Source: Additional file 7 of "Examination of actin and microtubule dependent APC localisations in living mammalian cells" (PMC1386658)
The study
The authors transiently express the human tumour suppressor protein APC, tagged with GFP, in cultured COS-7 cells (monkey kidney, not epithelial) and film where it sits in living cells and how it behaves. Other experiments in the study use shortened APC constructs and drugs that disrupt the cytoskeleton.

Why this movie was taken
It is part of the basic description of full-length GFP-APC in untreated cells, here with attention to the cell interior as well as the periphery. The only marker is GFP-APC; contrast is inverted, so darker means more GFP-APC. No membrane, microtubule or actin marker is present, and neighbouring cells may not be visible. Single panel, widefield fluorescence, 63x oil lens, 37°C, cells chosen for low expression. One frame every 3 s; 10 frames in the file, no printed clock. The black arrowhead was added by the authors to point out a spot. The scale bar is unlabelled; the legend of the matching figure gives 10 µm, but this is not confirmed for the movie.

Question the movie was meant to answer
Where is GFP-APC found in the cell, and does its position change over time in the interior and at the periphery, and if so how?

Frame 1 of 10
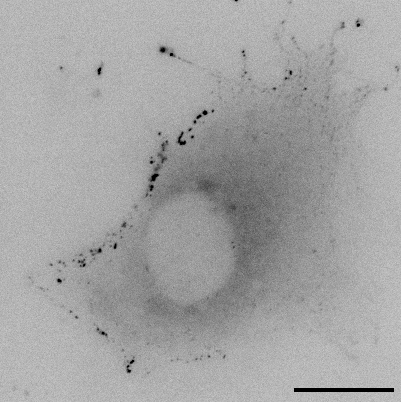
This COS-7 cell is expressing GFP-tagged APC, a very large scaffold protein that helps destroy β-catenin and also binds microtubules, directly and through EB1. In other cells, APC granules travel along microtubules, in part through a kinesin-2 linkage, and gather in clusters at microtubule ends near the edge; APC can also associate with the cell cortex by routes that depend on actin. The movie asks whether the interior and peripheral pools stay put or move, and whether they exchange material.

At the start, GFP-APC is divided into at least two pools. A diffuse cytoplasmic pool surrounds the nucleus and thins toward the margins, probably in part because the cell is thickest at its centre. The nucleus largely excludes the protein, and a denser, blurred patch caps one end of it. APC is known to visit the centrosome (PMC4880864), but with no marker this patch could equally be thick, organelle-rich cytoplasm. A concentrated pool forms dense puncta strung along the margin beside the nucleus, at the opposite corner and at the tips of slender extensions, so APC is clustered at particular stretches of the edge instead of coating it evenly. Toward the broad, spread side, finer granules line up in rows running outward, as expected if they sit on microtubules, though no microtubule marker confirms this. Only a few faint or blurred spots stand out in the interior. A single frame cannot show which granules are travelling and which are anchored.

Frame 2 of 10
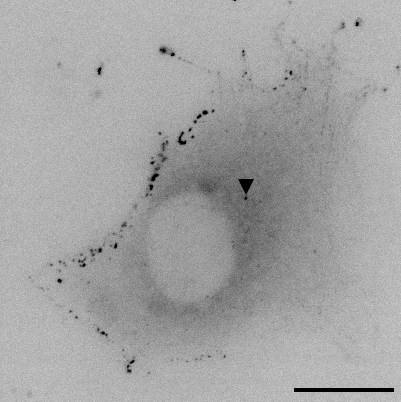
The interior pool now shows a distinct APC granule: a compact GFP-APC spot, marked by the authors' arrowhead, sits in the cytoplasm beside the nucleus where none stood out 3 s ago. A blurrier spot nearer the nuclear edge has vanished over the same interval, and it held about as much total GFP-APC as the sharp spot does now. The two are therefore probably one granule that has come into focus while moving about 1.5 µm outward (taking the bar as 10 µm), or about 0.5 µm/s. That would fit motor-driven transport along a microtubule, but two frames cannot establish a track. One granule leaving the focal plane as another entered it would look similar, though it would need matching brightness and timing. Sudden assembly from the diffuse pool seems less likely in 3 s.

The large marginal clusters beside the nucleus keep their positions and spacing, so this APC is probably anchored on this timescale. The finer granules toward the spread side shift and fade slightly, but too little to assign a direction.

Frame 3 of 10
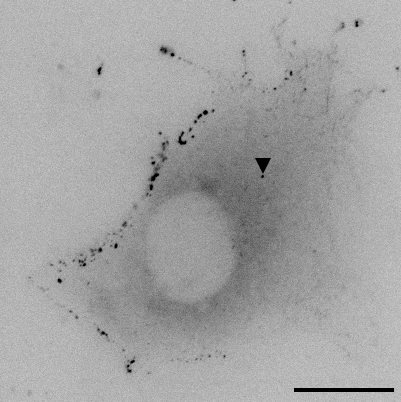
The interior APC granule now makes a directed outward run. The compact spot has left its place near the nucleus, and a spot of similar size and density lies about 2.8 µm farther out, almost straight away from the nucleus toward the spread side (taking the bar as 10 µm). As the only dense spot in this part of the cytoplasm in either frame, it is very probably the same granule. This strengthens the transport reading over a particle simply rising into focus.

Its mean speed, about 0.9 µm/s, suits a microtubule motor, whereas free diffusion would rarely carry a particle this size so far in 3 s. If microtubules radiate from near the nucleus, outward means plus-end-directed, probably by a kinesin. The track and motor remain unseen.

The marginal clusters hold their arrangement, so fast transport and stable peripheral retention coexist. No delivery to the edge is visible yet.

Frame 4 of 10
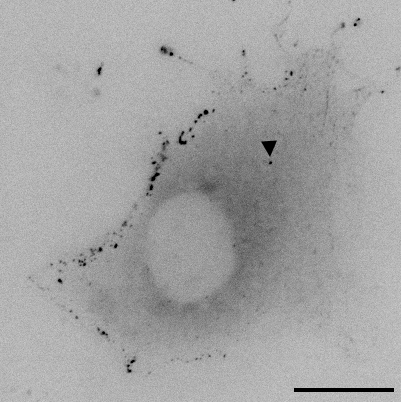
The APC granule continues outward for a second consecutive interval, moving about 1.5 µm farther from the nucleus (taking the bar as 10 µm). Its size and density are little changed, so this looks like one particle moving as a unit, and the repeated outward step further weakens the idea of unrelated spots drifting into focus. Its mean speed falls to about 0.5 µm/s, from 0.9. A brief pause, a detachment and rebinding, or a slower motor would all fit, and 3 s sampling cannot separate them. The path also bends slightly toward the upper margin, as it might along a curved microtubule or after a switch between tracks.

Near the spread side, APC still forms faint linear streaks parallel to the cell's long extension, probably along microtubules. The marginal clusters beside the nucleus hold their order and spacing. The granule is still well inside the cell, so it has not yet supplied any peripheral cluster.

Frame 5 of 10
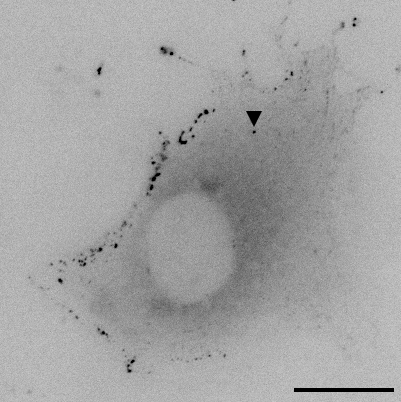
The APC granule speeds up again and heads for the upper margin, covering about 3.5 µm in 3 s (taking the bar as 10 µm). That is about 1.2 µm/s, its fastest step so far and still within the range of microtubule motors. Its former position is empty, and the new spot is equally compact, so a single particle remains the best reading. The recovery from 0.5 µm/s suggests the earlier slow step was a brief pause or rebinding, not a permanently slower motor.

The granule is now veering away from the spread side, so only part of this step takes it farther from the nucleus. A curved microtubule or a switch at a crossing would explain the turn.

Near the spread side, one APC streak now looks more like a row of separate dots, consistent with granules spaced along a filament. The marginal clusters beside the nucleus hold their pattern. The granule is still roughly 4 to 5 µm from the nearest edge puncta, so delivery remains unseen.

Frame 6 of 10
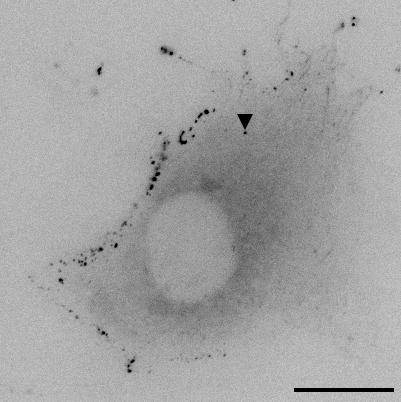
The APC granule slows sharply and no longer moves outward. It covers only about 0.9 µm (taking the bar as 10 µm), or about 0.3 µm/s against 1.2 µm/s in the previous step. It stays compact and dense, so it is probably the same particle, now moving sideways toward the marginal clusters beside the nucleus and getting no farther from the nucleus. A pause, a switch to a crossing microtubule, or a tug between opposing motors would each fit, as would a loose tether drifting with its filament. The sideways step makes it unsafe to read the whole path as plus-end-directed. The alternation of fast and slow steps looks more like intermittent transport than one steady run.

The granule remains almost 4 µm from the nearest marginal puncta. Those largely keep their order and spacing, but one thick cluster beside the nucleus, already narrowing at its waist, now separates into two beads. An anchored cluster may thus be an assembly of smaller units that can shift, unless a tilt or slight focus change merely resolves them. Near the spread side, the APC row that looked beaded now looks more continuous, so its granules probably shift or change focus within seconds.

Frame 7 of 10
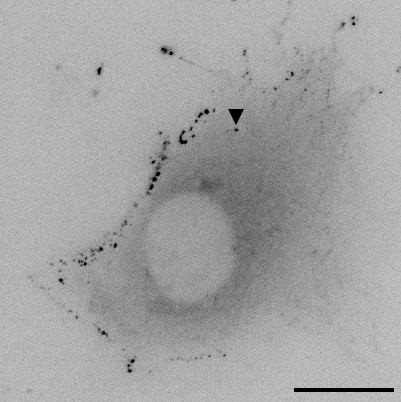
The APC granule keeps creeping sideways toward the marginal clusters beside the nucleus, covering about 0.9 µm again (taking the bar as 10 µm), or about 0.3 µm/s. Two successive slow steps in roughly the same direction argue against a simple stall. They fit slow or frequently interrupted transport along a track running across the cell, but two steps are too few to exclude opposing motors, or drift with a moving filament. The granule's distance from the nucleus barely changes, so this leg gives no clue to motor polarity.

The granule keeps about the same size, shape and density as in the previous frame, so it still moves as one unit. A much fainter APC spot lies just under 1 µm ahead, near where a barely visible one lay before, so it is probably separate and not a piece shed by the granule.

The marginal clusters remain in place, and the thick one beside the nucleus still reads as two beads. The nearest punctum is now about 3 µm away, so the granule is approaching but has not joined the peripheral pool.

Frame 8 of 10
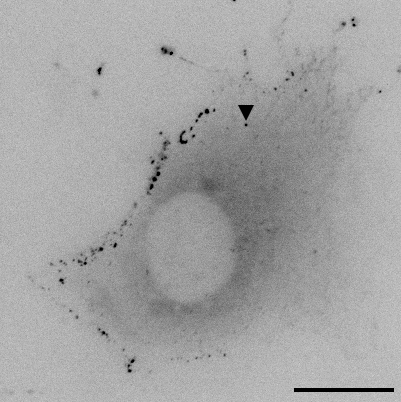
The APC granule reverses. After two slow steps toward the marginal clusters beside the nucleus, it moves back toward the spread side and also farther from the nucleus, covering about 1.1 µm (taking the bar as 10 µm), or about 0.4 µm/s. This turn makes bidirectional motion plausible, through opposing motors or a switch between crossing microtubules. It also argues against steady drift in one direction with a filament. A tethered or confined wobble could still explain these slow steps, though not the earlier fast run.

The granule stays compact and dense through the turn. The faint neighbouring APC spot stays almost where it was as the granule leaves, supporting a separate particle.

The marginal clusters keep their arrangement. The nearest punctum is now about 3.5 µm away, so the granule has approached this peripheral pool and turned away without joining it.

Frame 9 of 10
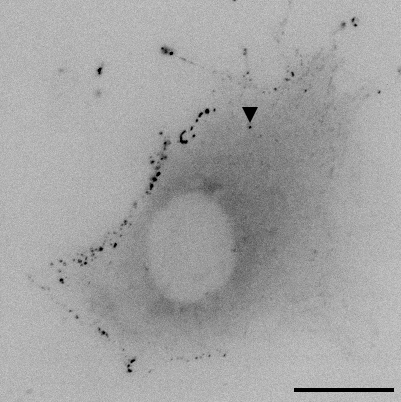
The APC granule has almost stopped. It moves only about 0.4 to 0.5 µm (taking the bar as 10 µm), roughly 0.15 µm/s, its smallest step so far, and continues sideways toward the spread side without getting farther from the nucleus. Since its fast run ended, it has gone back and forth within a region only about 2 µm long and less than 1 µm wide. That suits a granule that has paused, is held loosely on a filament or in the actin-rich cytoplasm, or is carried by opposing motors that nearly balance. A step this small needs no motor, so confined diffusion now explains this phase about as well as bidirectional transport does; it does not explain the earlier run at up to 1.2 µm/s.

The granule remains compact and dense, so it shows no sign of dispersing. The marginal clusters keep their arrangement, and the nearest punctum is now about 4 µm away. The granule is therefore still drawing away from the clusters beside the nucleus, and no exchange between them is visible.

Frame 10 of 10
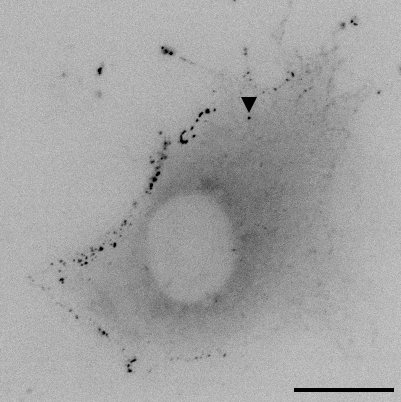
The APC granule resumes outward movement, now almost straight toward the upper margin: it covers about 0.9 µm (taking the bar as 10 µm), or 0.3 µm/s, and is farther from the nucleus than at any earlier time. Its near-stop was therefore probably a pause, not a final capture. Renewed transport along a microtubule is plausible, but a step this short could still be a loosely held particle shifting.

The granule stays compact and lies about 3 µm from the nearest upper-margin puncta, so the movie ends without visible delivery. Those puncta keep their places and do not become denser, so nothing suggests that new APC has arrived there.

The clusters beside the nucleus have kept their overall order, but they have slid a few tenths of a micrometre along the margin over the movie and one thick cluster has come to look like separate beads. Over 27 s, this cell thus shows a slowly shifting, persistent peripheral pool alongside an interior granule that moves intermittently, with fast runs, slow sideways steps and a net outward bias. One granule cannot establish that the interior pool supplies the edge.

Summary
GFP-APC occupies several pools in this COS-7 cell: a diffuse cytoplasmic pool largely excluded from the nucleus, with a denser patch capping the nucleus; dense clusters along selected margins and extension tips; finer granules in rows; and one prominent interior granule. That granule is conspicuous beside the nucleus at 3 s, runs outward from 3 to 9 s, and takes its fastest step (about 1.2 µm/s, taking the bar as 10 µm) between 9 and 12 s. It then moves slowly sideways, turns back between 18 and 21 s, nearly stops by 24 s and shifts outward again by 27 s. The fast phase suits motor transport along a microtubule; single kinesin-2 motors run at about 0.7 to 0.9 µm/s in vitro (PMC12527917). It is about three times faster than the APC comets reported in a companion movie (20.4 µm/min, about 0.34 µm/s), so riding a growing microtubule tip is unlikely. The slow steps, at 0.3 to 0.4 µm/s, could be pausing, opposing motors, loose tethering or association with microtubule ends.

The marginal clusters persist, but those beside the nucleus slide 0.2 to 0.3 µm along the edge and one separates into beads. In other cells, APC granules travel to microtubule ends. Here the granule reaches no cluster.

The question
The movie answers partly. GFP-APC is found diffusely in the cytoplasm, in interior granules and in clusters at particular stretches of the edge (frame 1). Its position does change in the interior: one granule travels several micrometres toward the upper margin, quickly in frames 2 to 5 and slowly, with a reversal, in frames 6 to 10. The blurred spot of frame 1 is probably the same granule out of focus, since it holds a similar amount of GFP-APC and vanishes as the sharp spot appears. At the periphery, most clusters stay in place apart from small shifts and rearrangements (compare frames 1, 6 and 10). The row beside the nucleus resembles the nearly immobile cortical puncta at cell contacts in a companion movie of confluent cells, but no neighbour is visible here to confirm a contact. The frames do not show exchange between pools, identify the track or motor, or establish how typical this granule is.

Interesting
1. A punctum at the far spread-side extension moves toward the cell body, about 0.8 µm over 27 s, more than half of it in the first 9 s (frames 1, 4, 7, 10). At about 0.03 µm/s it is roughly ten times slower than the retrograde APC puncta of a companion movie, so APC there may ride retrograde actin flow or a retracting extension instead of a shrinking microtubule. Moderately sure of the motion, unsure of the cause. Film it with membrane and actin markers, then block actin turnover or myosin II.

2. A thick cluster beside the nucleus in frame 1 narrows at its waist and looks like separate beads by frame 6, and the paired puncta at another extension tip separate and change their relative position (frames 2, 4, 6, 10). Clusters may be assemblies of mobile subunits despite their stable position. Moderately sure of the rearrangement, less sure of its cause, since tilt or focus could contribute. Use fast z-stacks, and photobleach single clusters to measure exchange.

3. The granule stays compact through fast and slow phases, so switching probably reflects its motors, tracks or tethers rather than disassembly. Moderately sure. Image it with labelled microtubules at several frames per second, then inhibit kinesin-2, kinesin-1 (both implicated in APC localisation, PMC4895226) or dynein and compare run speeds, pauses and reversals across many granules.

